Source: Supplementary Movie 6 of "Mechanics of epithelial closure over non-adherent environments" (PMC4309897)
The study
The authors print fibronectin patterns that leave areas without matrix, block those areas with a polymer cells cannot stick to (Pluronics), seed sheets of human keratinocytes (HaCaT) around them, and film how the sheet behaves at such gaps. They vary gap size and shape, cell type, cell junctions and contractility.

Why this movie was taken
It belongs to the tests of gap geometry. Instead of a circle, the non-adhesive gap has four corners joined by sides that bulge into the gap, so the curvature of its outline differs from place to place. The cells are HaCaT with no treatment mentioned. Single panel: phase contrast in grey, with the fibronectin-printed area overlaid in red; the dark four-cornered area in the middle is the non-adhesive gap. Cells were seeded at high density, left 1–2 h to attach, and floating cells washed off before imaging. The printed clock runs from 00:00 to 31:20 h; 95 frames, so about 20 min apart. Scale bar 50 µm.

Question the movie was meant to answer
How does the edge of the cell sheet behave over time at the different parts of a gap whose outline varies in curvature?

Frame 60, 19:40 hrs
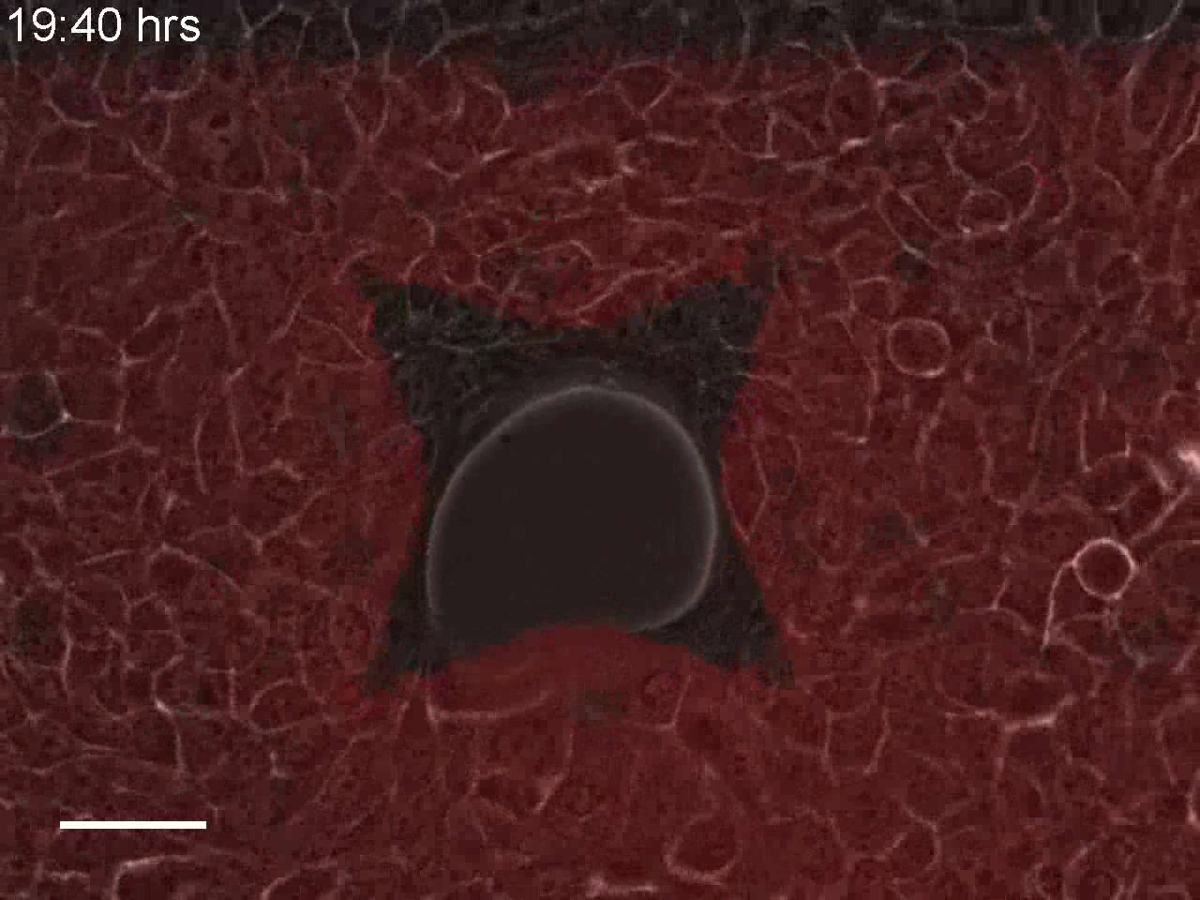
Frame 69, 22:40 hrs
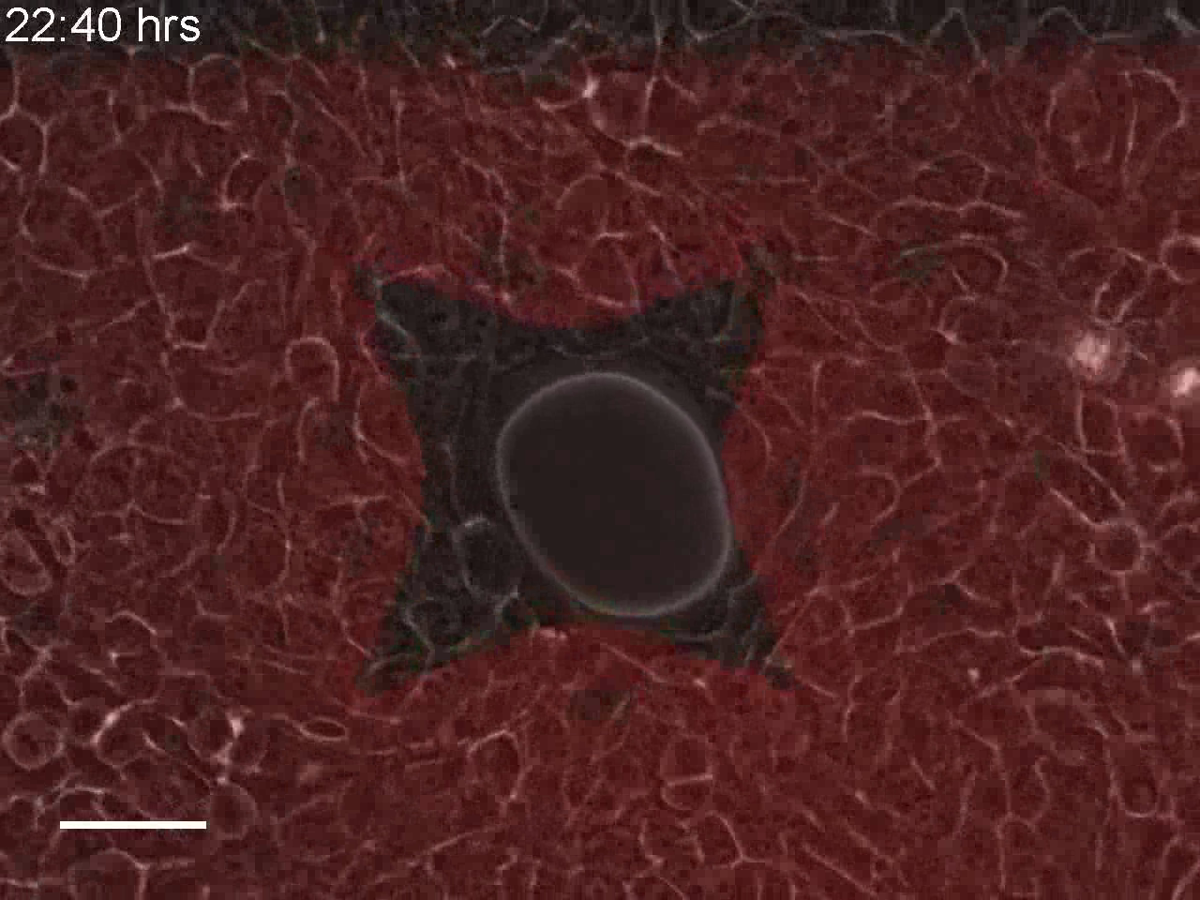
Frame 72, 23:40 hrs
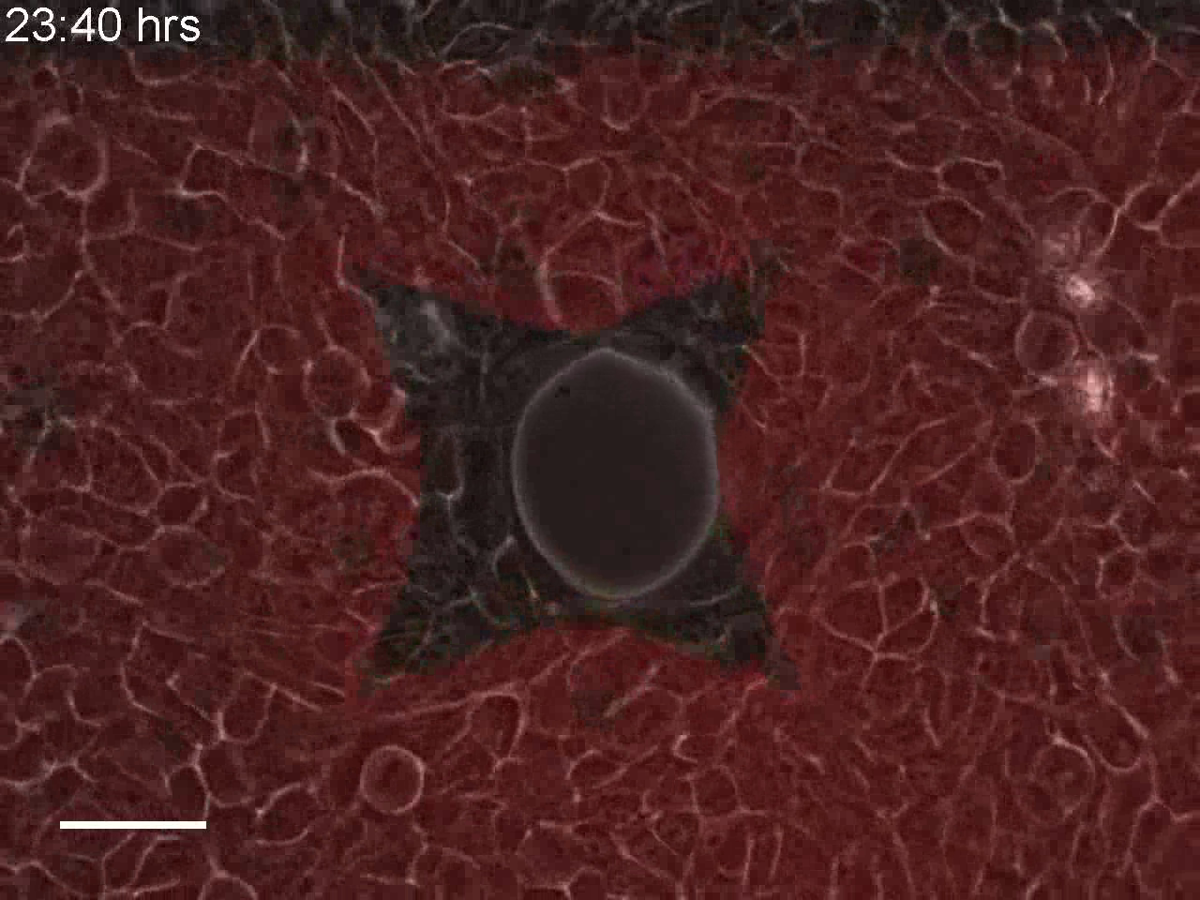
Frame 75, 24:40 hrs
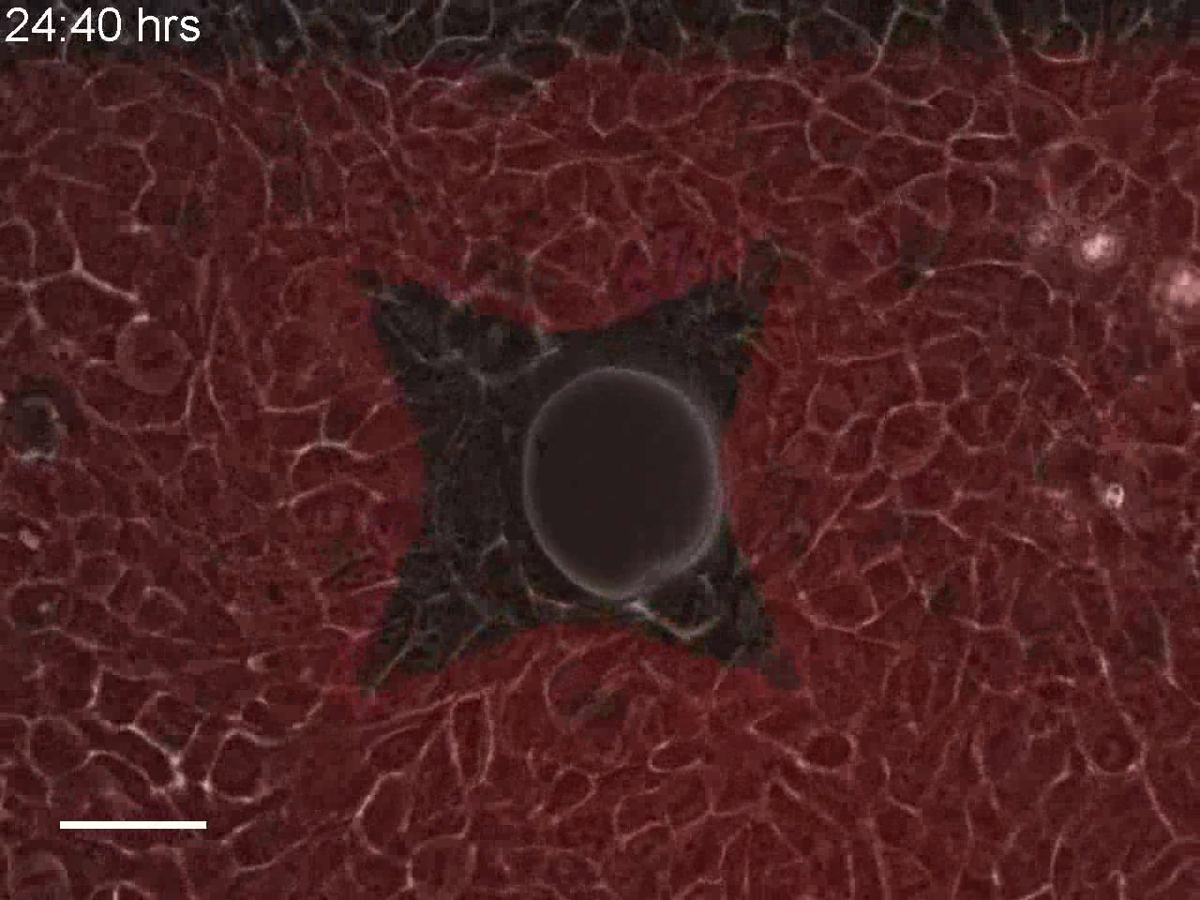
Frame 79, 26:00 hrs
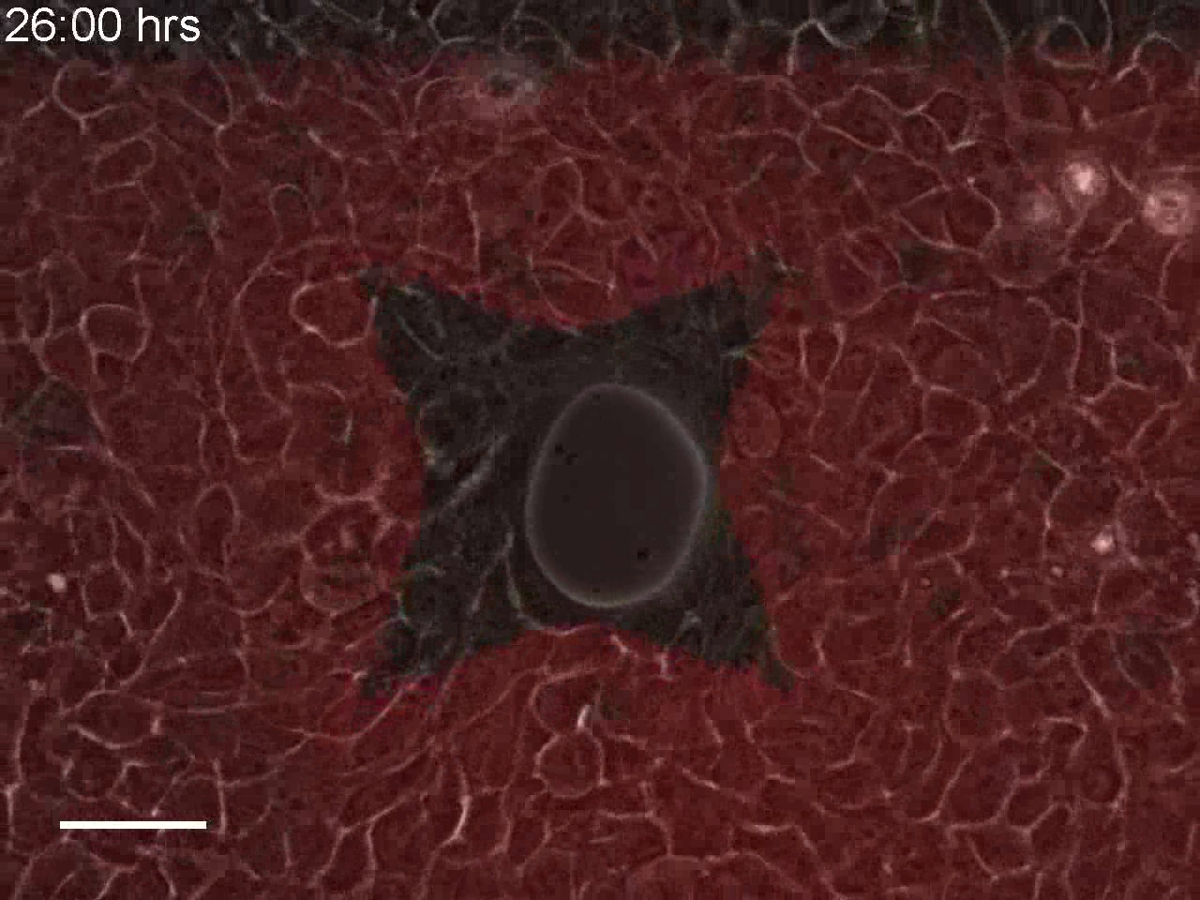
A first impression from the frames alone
Two near-circular rims with opposite fates: the larger one reopens, the smaller one closes without further retreat. Frames: at 17:40 the rim is a smooth near-circle about 85 µm across, then loses its symmetry and the gap regains about a fifth of its area. At 27:20 it is again near-circular but smaller, and it then shrinks to closure by about 31:00 with no visible setback. Curvature alone does not separate the two cases qualitatively, because both rims were concave all round. Inference: a threshold may lie in hole size, width of the suspended belt, cell density or quiet in the surrounding sheet. Drift started at 17:40 but was almost absent along the gap's long axis from 27:20 to 28:40. Established: line tension acts more strongly as radius falls, so one mechanism could give noisy behaviour above some radius and one-way closure below it.

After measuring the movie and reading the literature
Smaller cell-sheet hole also reopens before closing
A hole in one skin-cell sheet over a non-sticky patch reopened twice, once from about 79 µm wide and again from about 59 µm wide, before it closed, so this movie does not show that holes under about 70 µm close without retreat.

What cannot be tested comes first. A threshold claim needs retreat probability against radius in many identical gaps, and a causal claim needs tension measurements or drug doses. These movies offer neither, so only the observation and its direct contradiction can be judged.

The finding contrasts two moments when the suspended rim was nearly round. At 17:40 the hole was about 80 µm across and then reopened; at 27:20 it was about 62 µm across and then closed. Both moments are real. Area rose from 4889 µm² at 18:00 to 6033 µm² at 19:00, +23% (seen), and after 27:20 it fell at every step until the hole was too small to trace.

The contrast of fates is not real. 27:20 lies one frame past the peak of a second reopening. Between 25:20 and 27:00 the area rose from 2735 to 3237 µm², +18%, over five consecutive intervals, visible by eye and in the same direction in a second segmentation. So 2 of 2 clear reopenings in this gap include one starting at 59 µm, below the finding's 70 µm. The printed pattern moved about one pixel at most, excluding stage drift.

Other gaps give limited support. Of two other closing movies that could be measured, one (Movie 1) retreated slightly, from about 50 µm by about 10% judged on its rim; the mask gives +24% but under-fills. Movie 9 showed no measured retreat up to frame 58. The paper's plots are stronger: at least 2 of 17 traces of 100 µm gaps rebound from perimeters of about 150 µm or less (Fig 2a), and one 150 µm gap shrank to roughly 43-48 µm across and then reopened widely (Fig 3c). The authors state that the purse-string 'relaxes intermittently'. Fig 3f shows this gap only at 0, 18 and 31 h, so its reopenings are hidden.

Some measurements favour a size effect. The second retreat was smaller and slower, dropping to +10% after smoothing, and below 59 µm this gap did not reliably retreat. Retreats may become rarer with shrinking radius, as the paper's curvature-dependent tension would allow, and a threshold below about 45 µm is not excluded.

The whole sheet also swings vertically, with falling amplitude, and the last run starts as it quiets. Yet lagged correlation peaks at 0.37 over under two cycles, speed shows no relation (p 0.34), the strong upward swing gave almost no retreat, and Movie 1 retreated with little drift. That is one coincidence in one gap.

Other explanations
(1) One-way threshold near 70 µm. FOR: monotonic closure after 27:00; tension acts harder at small radius (established); the paper estimates a critical R of about 40 µm. AGAINST: retreat from 59 µm here, Fig 3c trace, small retreat in Movie 1. 4%. The same idea with a threshold below about 45 µm is untested.
(2) Softer rule, retreats rarer or smaller at small radius. FOR: second retreat smaller and slower, Movie 1 about +10% by rim, paper's tension-with-curvature model. AGAINST: Fig 3c has a large reopening from small size. Needs retreat probability against radius over many gaps, which these movies cannot give. 40% as an additional effect.
(3) Sheet swing drives retreats and closure finishes when it dies out. FOR: both retreats fall in downward phases, and closure coincides with quiet. AGAINST: lagged correlation at most 0.37 over under two cycles; speed against area change rho 0.15, p 0.34; the strong upward swing at frames 65-72 gave almost no retreat; Movie 1 drifted 0.7 µm/frame or less in its retreat. 25% as a contributor.
(4) Segmentation, focus or stage artefact. AGAINST: seen by eye, the late one in two segmentations, fixed pattern edge. 2%.

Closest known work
Nearest: PMC4309897 (source, opened). Same: intermittent relaxation of non-adhesive gaps reported and plotted, size-limited closure modelled. Different: reopening of this four-cornered gap is not mentioned or plotted. What is left as new: only the description of two reopenings in this one gap.
PMC4510701 (opened, passages): purse-string speed depends on edge curvature, and retraction at positive curvature when crawling is hindered; substrate allows crawling; no size threshold seen in those passages.
PMC13016479 (review, opened, passages): cites transient opening at low tissue tension and size-dependent start of closure in models.
PMC13404738 (preprint, keyword search only): no oscillation or reopening passage found.
PMC6458407 (abstract only): lipid pores above a critical radius grow; a physical analogue.
Recalled but not found by search and so not used as evidence: work on tissue fusion over non-adhering surfaces, and on sustained oscillations of keratinocyte sheets.

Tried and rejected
Low-texture mask failed on the main movie before frame 57, on Movie 11 (thin strand; jumps late) and was ragged on Movie 3; an earlier version returned no output. Rises in Movie 1 at frames 24-29 alternate frame by frame and were rejected as noise. The rise at frames 41-47 of the main movie was not counted (trace misses a corner). Movie 1 mask diameter of 33 µm was rejected in favour of the rim seen in a check (about 50 µm). Movie 9 after frame 58: a small hole lingers to about frame 66, with mask values too erratic to score. Drift as sole driver rejected. The finding's proposed tests (retreat probability in many identical gaps, low-dose blebbistatin) cannot be run on these movies.

